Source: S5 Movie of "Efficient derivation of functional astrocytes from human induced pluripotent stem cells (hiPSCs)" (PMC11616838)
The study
The authors differentiate neural progenitor cells, made from human iPSC lines of healthy female donors, into astrocytes over 42 days (21 days in induction medium with 2% serum, then 21 days in serum-free maturation medium with CNTF). They then examine the cells' markers, gene expression, cytokine secretion and intracellular calcium.

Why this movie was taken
It is part of the functional characterisation of the cultures. It shows cells of the BIOT.009 line at the astrocyte stage (Day 42), loaded with the calcium indicator dye Fluo-4 Direct (green, brighter when intracellular calcium rises) in the presence of probenecid, which limits loss of dye from the cells. No stimulus is described; the recording is of spontaneous activity. Live widefield-type fluorescence imaging on an ImageXpress Nano, FITC filter, 40x objective, single field, one image per second for 5 min (301 frames). No clock or scale bar is visible in the frames supplied.

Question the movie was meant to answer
Does intracellular calcium change over time in these unstimulated cells, and if so, in which cells or regions, when, and with what time course?

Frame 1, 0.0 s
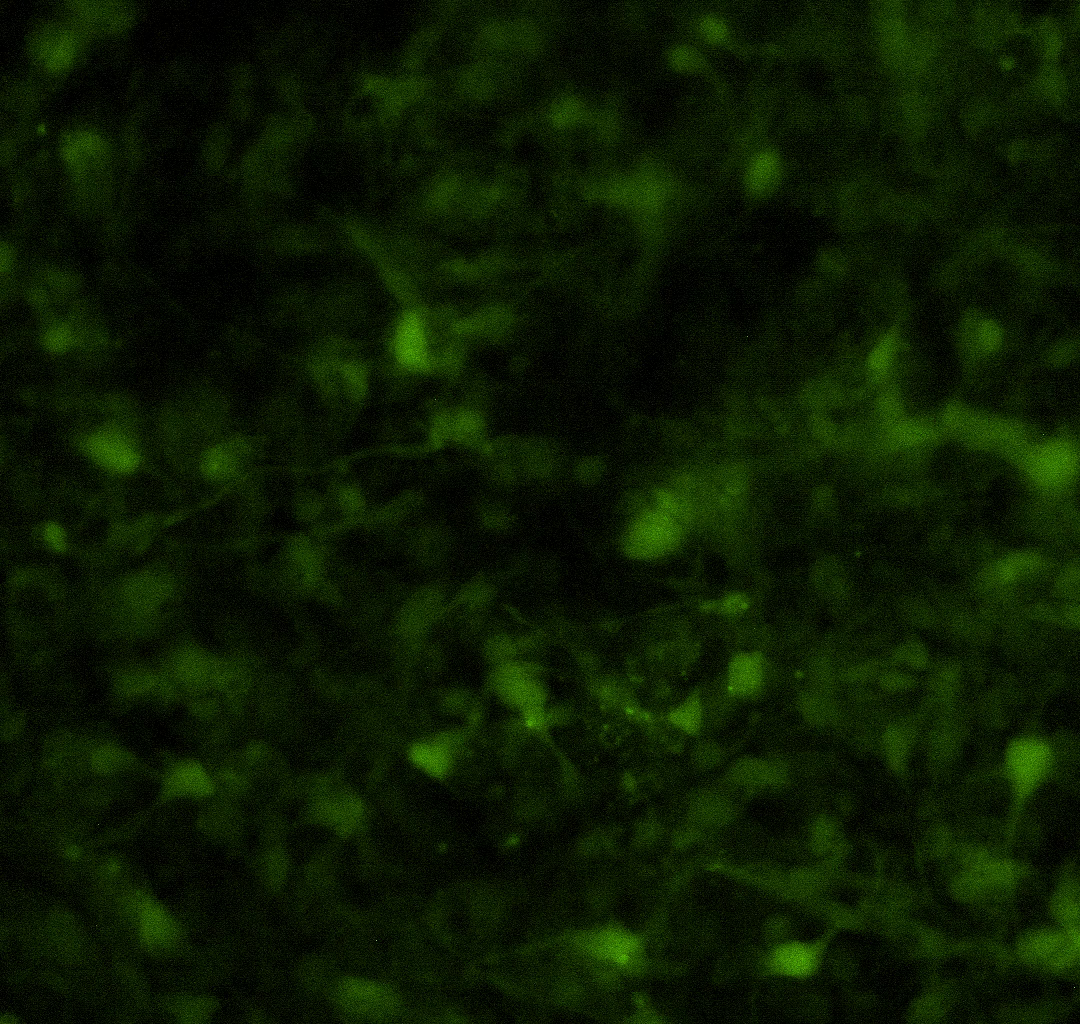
These human iPSC-derived cells, 42 days into astrocyte differentiation, form a crowded, layered network of somata and processes. Astrocytes do not fire action potentials in the usual sense. In other astrocyte preparations, their spontaneous signals arise mainly when IP3 receptors release calcium from the endoplasmic reticulum, with entry across the plasma membrane contributing, particularly in fine processes. SERCA pumps and plasma-membrane extrusion then restore the low resting level, so a somatic event usually lasts seconds to tens of seconds, and gap junctions or released ATP can carry it to neighbours. The recording asks whether these cells do this unprompted, and whether they act singly or together.

At this moment most cells hold a dim Fluo-4 signal, probably near resting calcium, while scattered compact somata are several-fold brighter. Some extend processes: a teardrop-shaped cell tapers into a single one, and a thin, long process runs between somata. Such shapes fit immature astrocytes, but residual progenitors or neurons cannot be excluded without markers. Fluo-4 is not ratiometric, so a bright soma may have high calcium, more dye or simply greater thickness, and out-of-focus cells add haze. The small bright puncta may be compartmentalised dye or debris. Only change from this baseline will reveal signalling.

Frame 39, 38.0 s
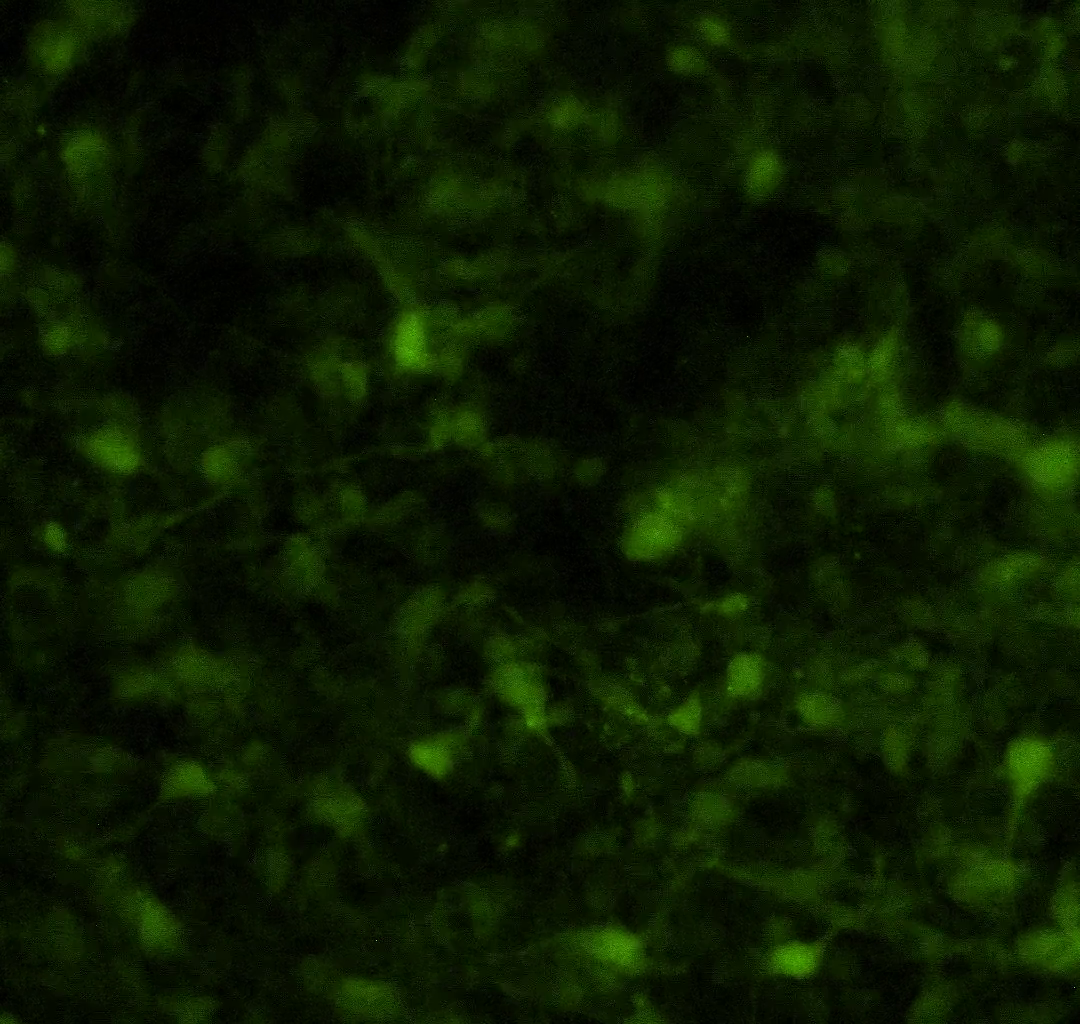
Individual cells are now raising calcium unprompted, and one of them carries the signal along a process. A dim cell at the lower left is lit in the first frame and clears within about 10 s. Near 26 to 28 s a faint looped process several soma lengths away brightens, and the signal runs along a thin continuous strand toward that cell at roughly two-thirds of a soma length per second. The soma lights again from about 37 s. Such a steady front suggests regenerative release, each stretch triggering the next. The strand is probably the cell's own process, although an end-to-end neighbour is possible.

Other cells act alone. A small soma in the dim area right of centre brightens between 13 and 19 s and is near baseline by 38 s. A larger soma several cell widths below it rises from about 25 s and stays high, a far-left cell pulses at 29 s, and a mottled patch beside the branching strand has lit up by 38 s.

The small soma's faster rise and slower decline would fit store release followed by SERCA uptake and extrusion, though Fluo-4 cannot identify the source or exclude a neuron. No front joins these other sites, so independent triggering is likely. The brightest somata barely change, so brightness need not mean activity.

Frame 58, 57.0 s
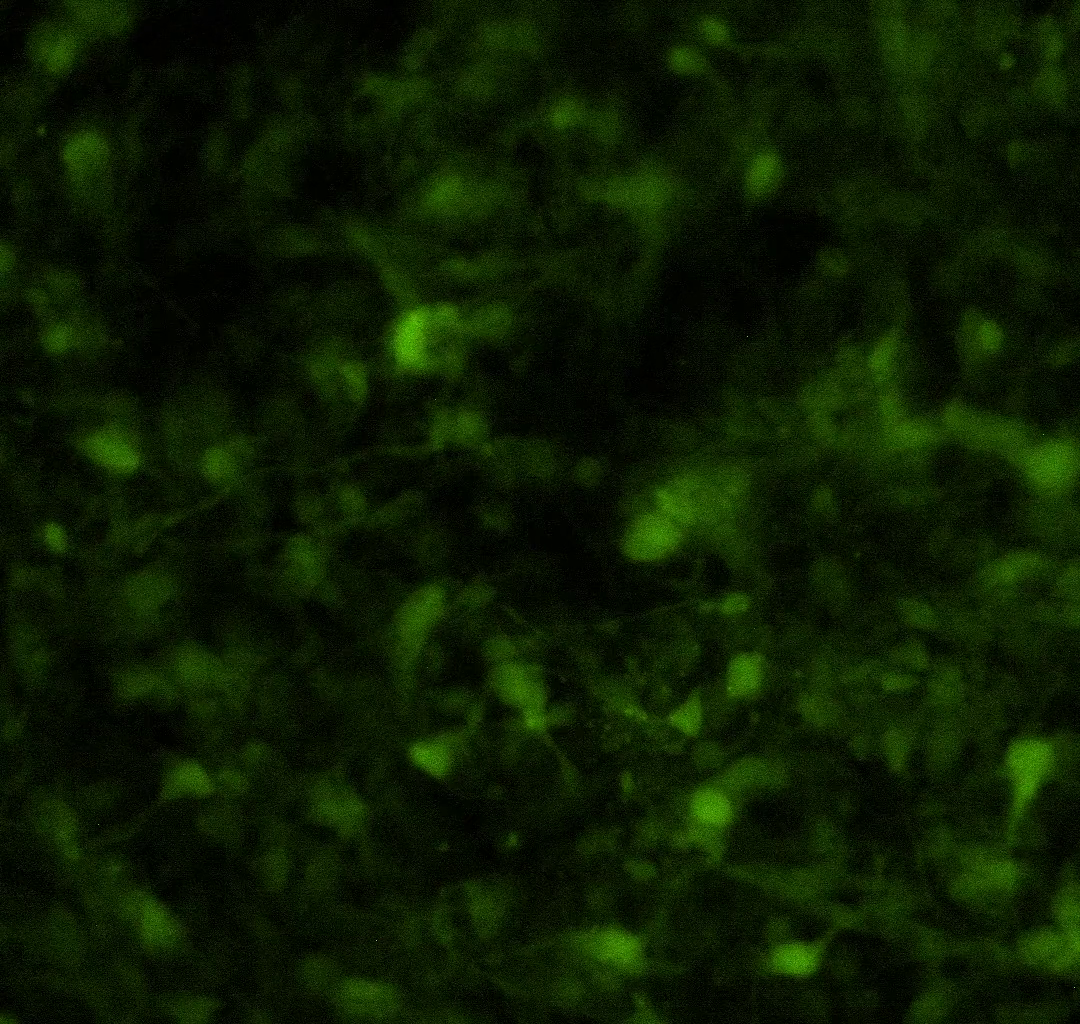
Calcium signalling spreads to more cells, and the wave along the long process begins again. The lower-left soma peaks at about 41 s and clears by the late forties. A second wave starts at the looped end of its process near 53 s, about 25 s after the first, and has run more than halfway to the soma by 57 s. The far-left cell also pulses again at 57 s, 28 s after its first. Regular repeats like these suggest a local cycle of release, refilling and receptor recovery rather than chance triggering.

The larger soma that was high at 38 s has passed half-decay by 46 s, so its event lasted roughly 20 s, like the first small soma's. The mottled patch fades only partly.

A round soma in the lower part of the network climbs between 44 and 51 s and is still bright at 57 s. The irregular area below it and an elongated neighbour brighten over the same seconds, more weakly; they may be its own processes or coupled cells. An elongated cell farther left rises more slowly, from about 48 s. By 57 s a cell touching the brightest upper soma is climbing fast, while that soma changes little.

Scattered onsets still favour local triggers, probably store release, with clearance setting the slower decay.

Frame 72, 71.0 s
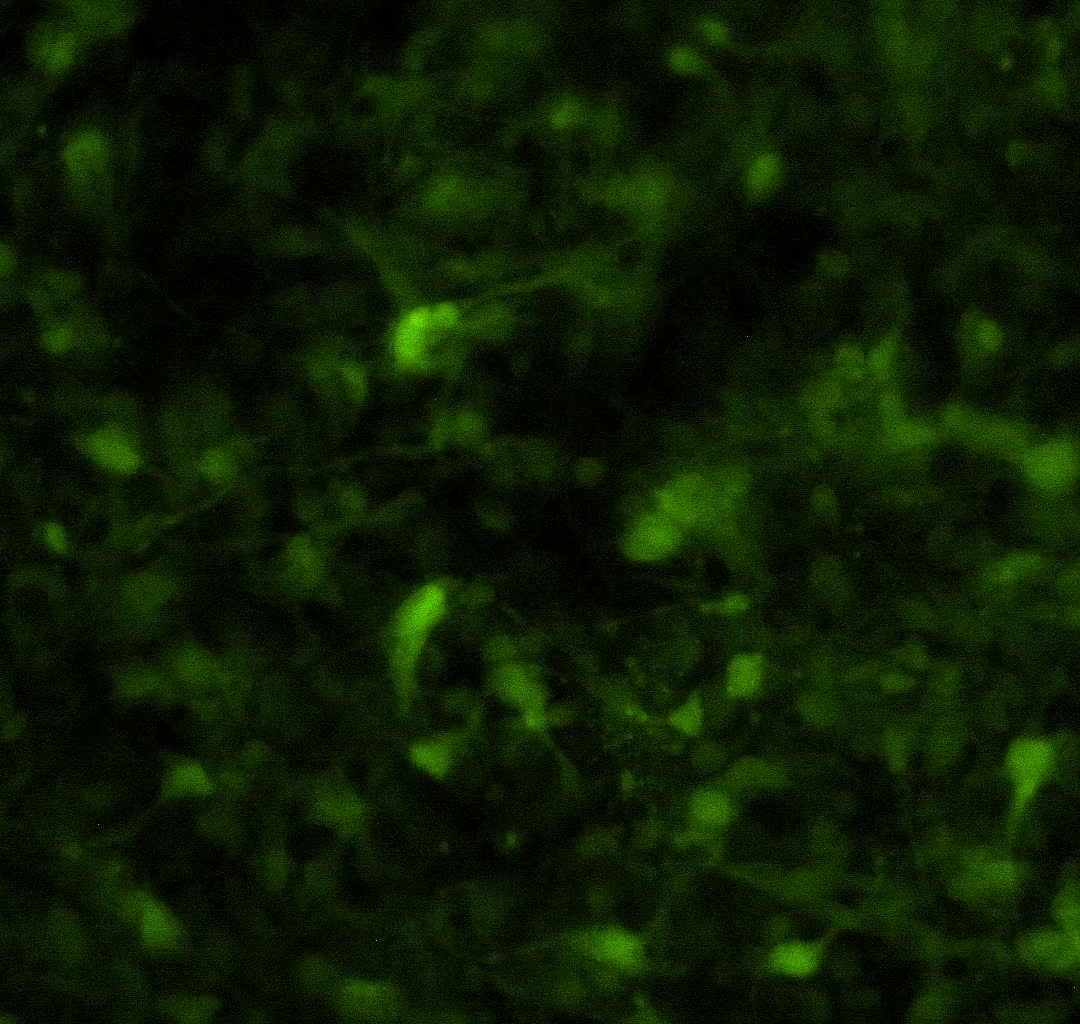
The elongated, crescent-shaped cell at the centre-left now has the strongest calcium event in view. It is the cell that was rising slowly from about 48 s. Its Fluo-4 signal stays modest at 57 s, climbs steeply between 59 and 62 s along the whole soma and tapering end, peaks around 64 to 66 s and is only slightly lower by 71 s. A slow ramp followed by a fast phase would fit calcium-sensitised IP3 receptors, with early release promoting more, but entry is not excluded.

The cell touching the brightest upper soma sends its signal outward along a thin process. Its soma reaches half-maximum at about 58 s, the middle of the process at 61 to 65 s and the branched far end at 67 s. This progressive delay along one continuous structure suggests a wave within a single cell.

The wave running toward the lower-left soma behaves differently: it fades along the process by about 62 s and the soma stays dark, as if the signal fell below the threshold for invading the cell body. In mouse astrocytes, too, some events begin in distal processes and die before the soma (PMC11089000).

The round lower soma fades gradually, consistent with clearance, while the neck of the teardrop-shaped cell at the far right rises and peaks near 63 s. Activity remains local, although several cells are active at once.

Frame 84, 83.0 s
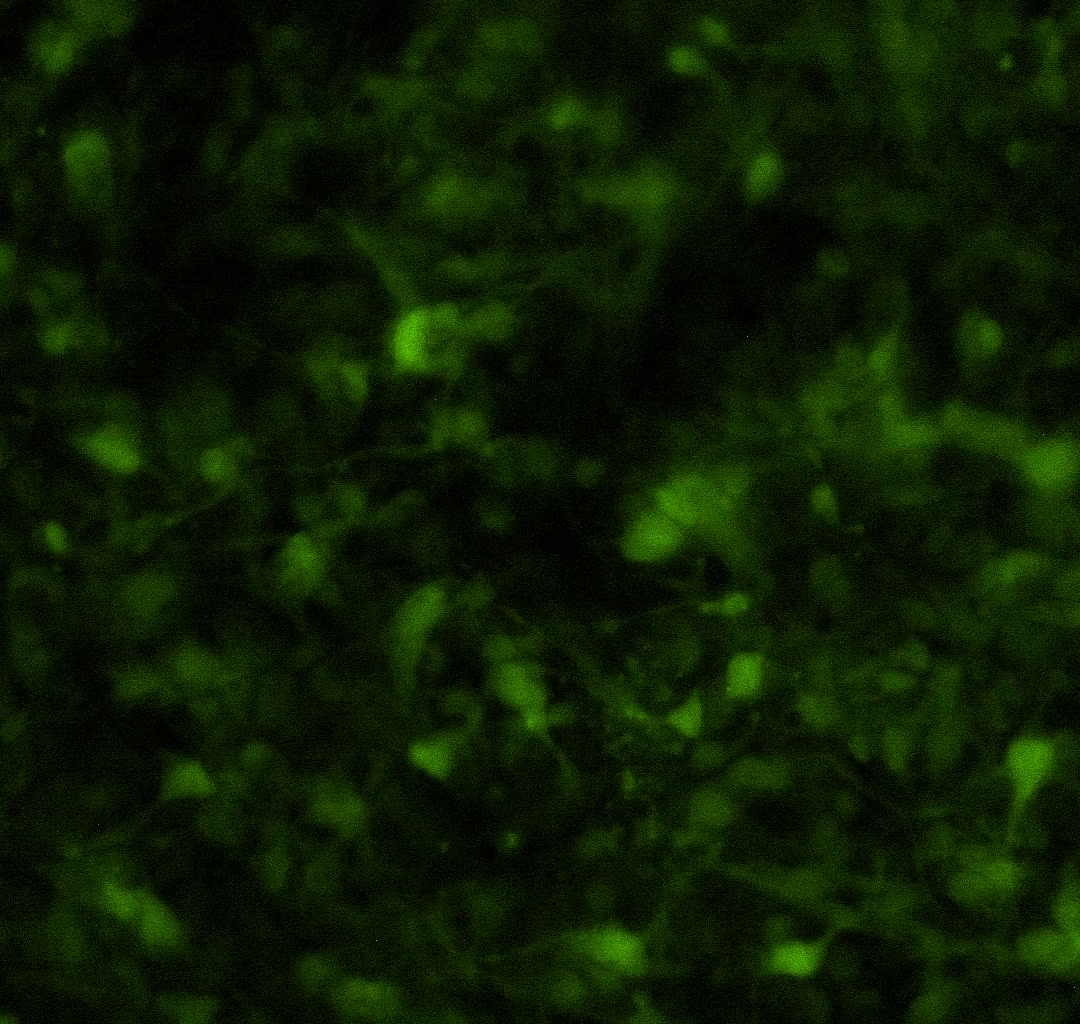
Some large calcium events are clearing while new and repeat events start elsewhere. The crescent-shaped cell falls steadily from 71 s and by 83 s is only modestly above its surroundings. It took about 5 s from half-maximum to peak but some 14 s from peak back to half. This asymmetry fits a regenerative release that ends, followed by slower SERCA uptake and extrusion, though dye binding can prolong the apparent decay.

The cell touching the brightest upper soma also dims, and its process fades over the same seconds, almost disappearing by 83 s. Their shared decline supports one cell with its process, while the persistent brightness of the adjoining soma sets that soma apart. The round lower soma returns toward background, and the mottled patch finishes a second rise that peaks near 72 s.

The small soma below the branching strand that fired at 19 s brightens again from about 73 s, an interval of about a minute. A cell at the lower left more than doubles its signal from about 77 s, beside an already bright soma, and a cell left of the crescent begins to rise. A third wave leaves the looped process at about 78 s, again some 25 s after the last, and is two-thirds of the way to the lower-left soma by 83 s. The far-left cell pulses near 82 s. Most sites trigger separately; the travelling wave stays on its own process.

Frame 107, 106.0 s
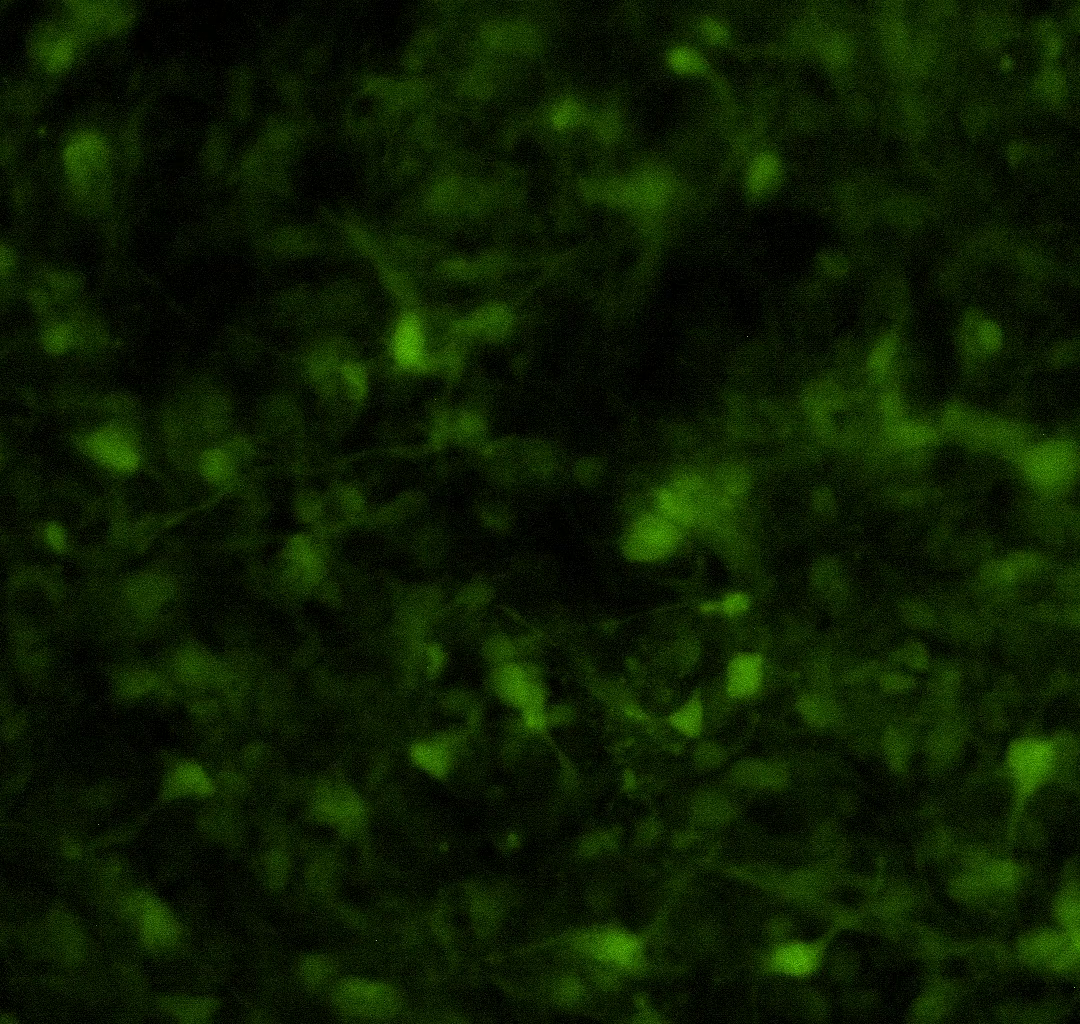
The largest calcium events finish while cells that were active earlier fire again. The crescent-shaped cell merges into its surroundings by about 91 to 94 s, some 30 s after its steep rise, so clearance by SERCA and plasma-membrane extrusion has probably restored its resting level. The cell touching the brightest upper soma is back near baseline by about 91 s while that soma stays bright, so they are separate cells. The lower-left cell that lit at 77 s also fades, leaving its steady neighbour.

The third wave along the long process reaches its lower-left soma, which lights from 88 s and peaks at 91 s. The second wave had failed, so invasion of the soma has so far alternated with failure, perhaps because the soma needs longer than 25 s to recover. A fourth wave begins near 101 s.

The larger soma right of centre that fired at 34 s peaks again at about 96 s. A small elongated cell near the lower somata is bright from 88 to 104 s, and the cell left of the crescent peaks near 90 s, then dims. A small soma at the crescent's edge grows clearer from 94 s, perhaps through its own rise or simply because the crescent no longer masks it. No front links these other sites, so shared triggering remains unproven.

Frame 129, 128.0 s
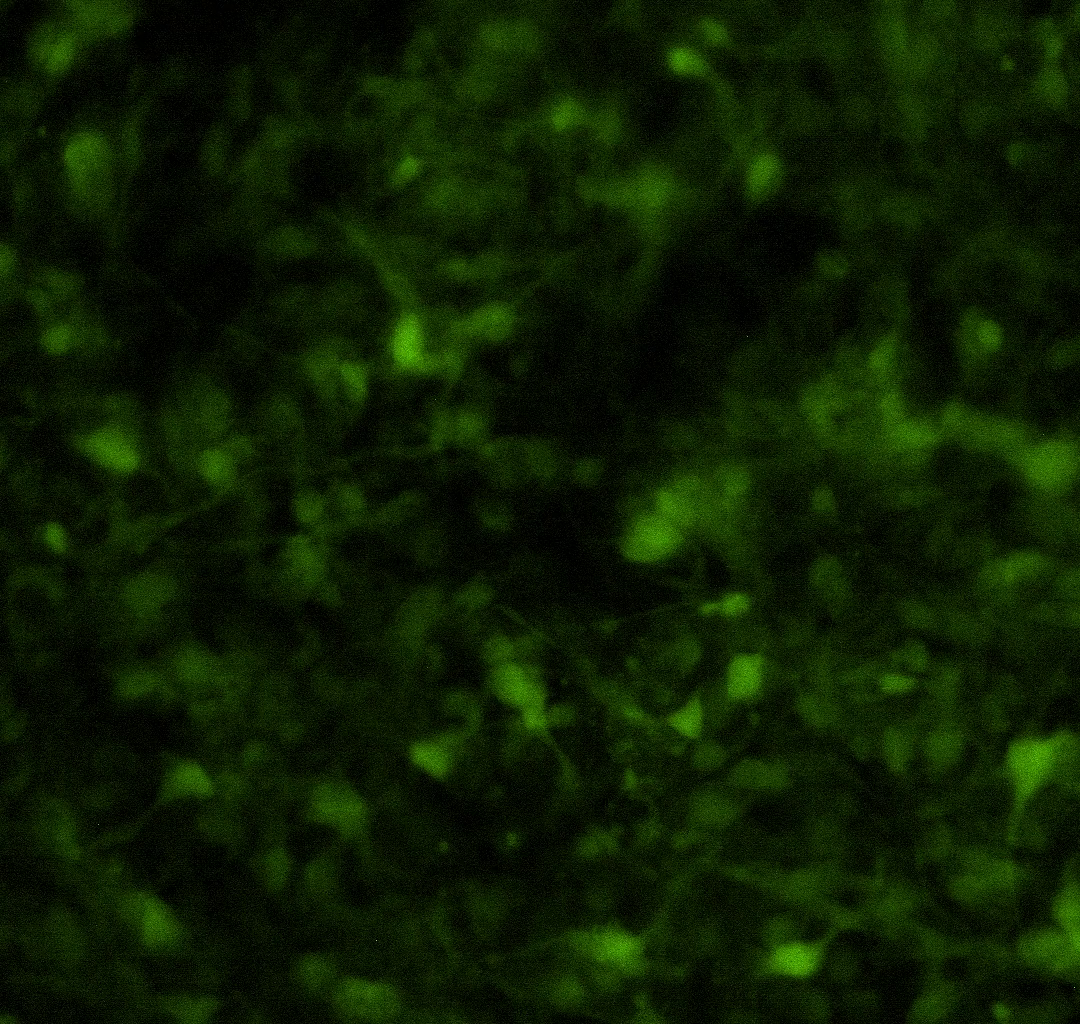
Local calcium rises continue at scattered sites, each on its own schedule. The fourth wave along the long process fades at about 111 s without lighting the lower-left soma, so the process conducts every cycle while the soma has answered only every second one. A fifth wave starts near 127 s.

The small soma at the crescent's edge fades from about 121 s and has almost merged with its surroundings by 128 s, although the crescent stays quiet. Its earlier appearance was therefore probably its own event, lasting roughly 30 s, rather than simple unmasking.

A small soma above the brightest upper soma, previously indistinguishable from background, emerges around 121 to 124 s and is clear by 128 s. A spindle-shaped cell on the right brightens modestly from about 113 s and stays up. A broad shape behind the teardrop-shaped cell at the far right peaks near 121 s. At the far left, a cell near the end of a long process more than doubles its signal at about 124 s, a minute after a similar event.

Below the brightest upper soma a diffuse patch also begins to brighten. It lies beneath the cell that fired at 57 s, which itself stays near baseline with its process dark, so this is a different cell. These sites are far apart and no front joins them, which favours independent triggers.

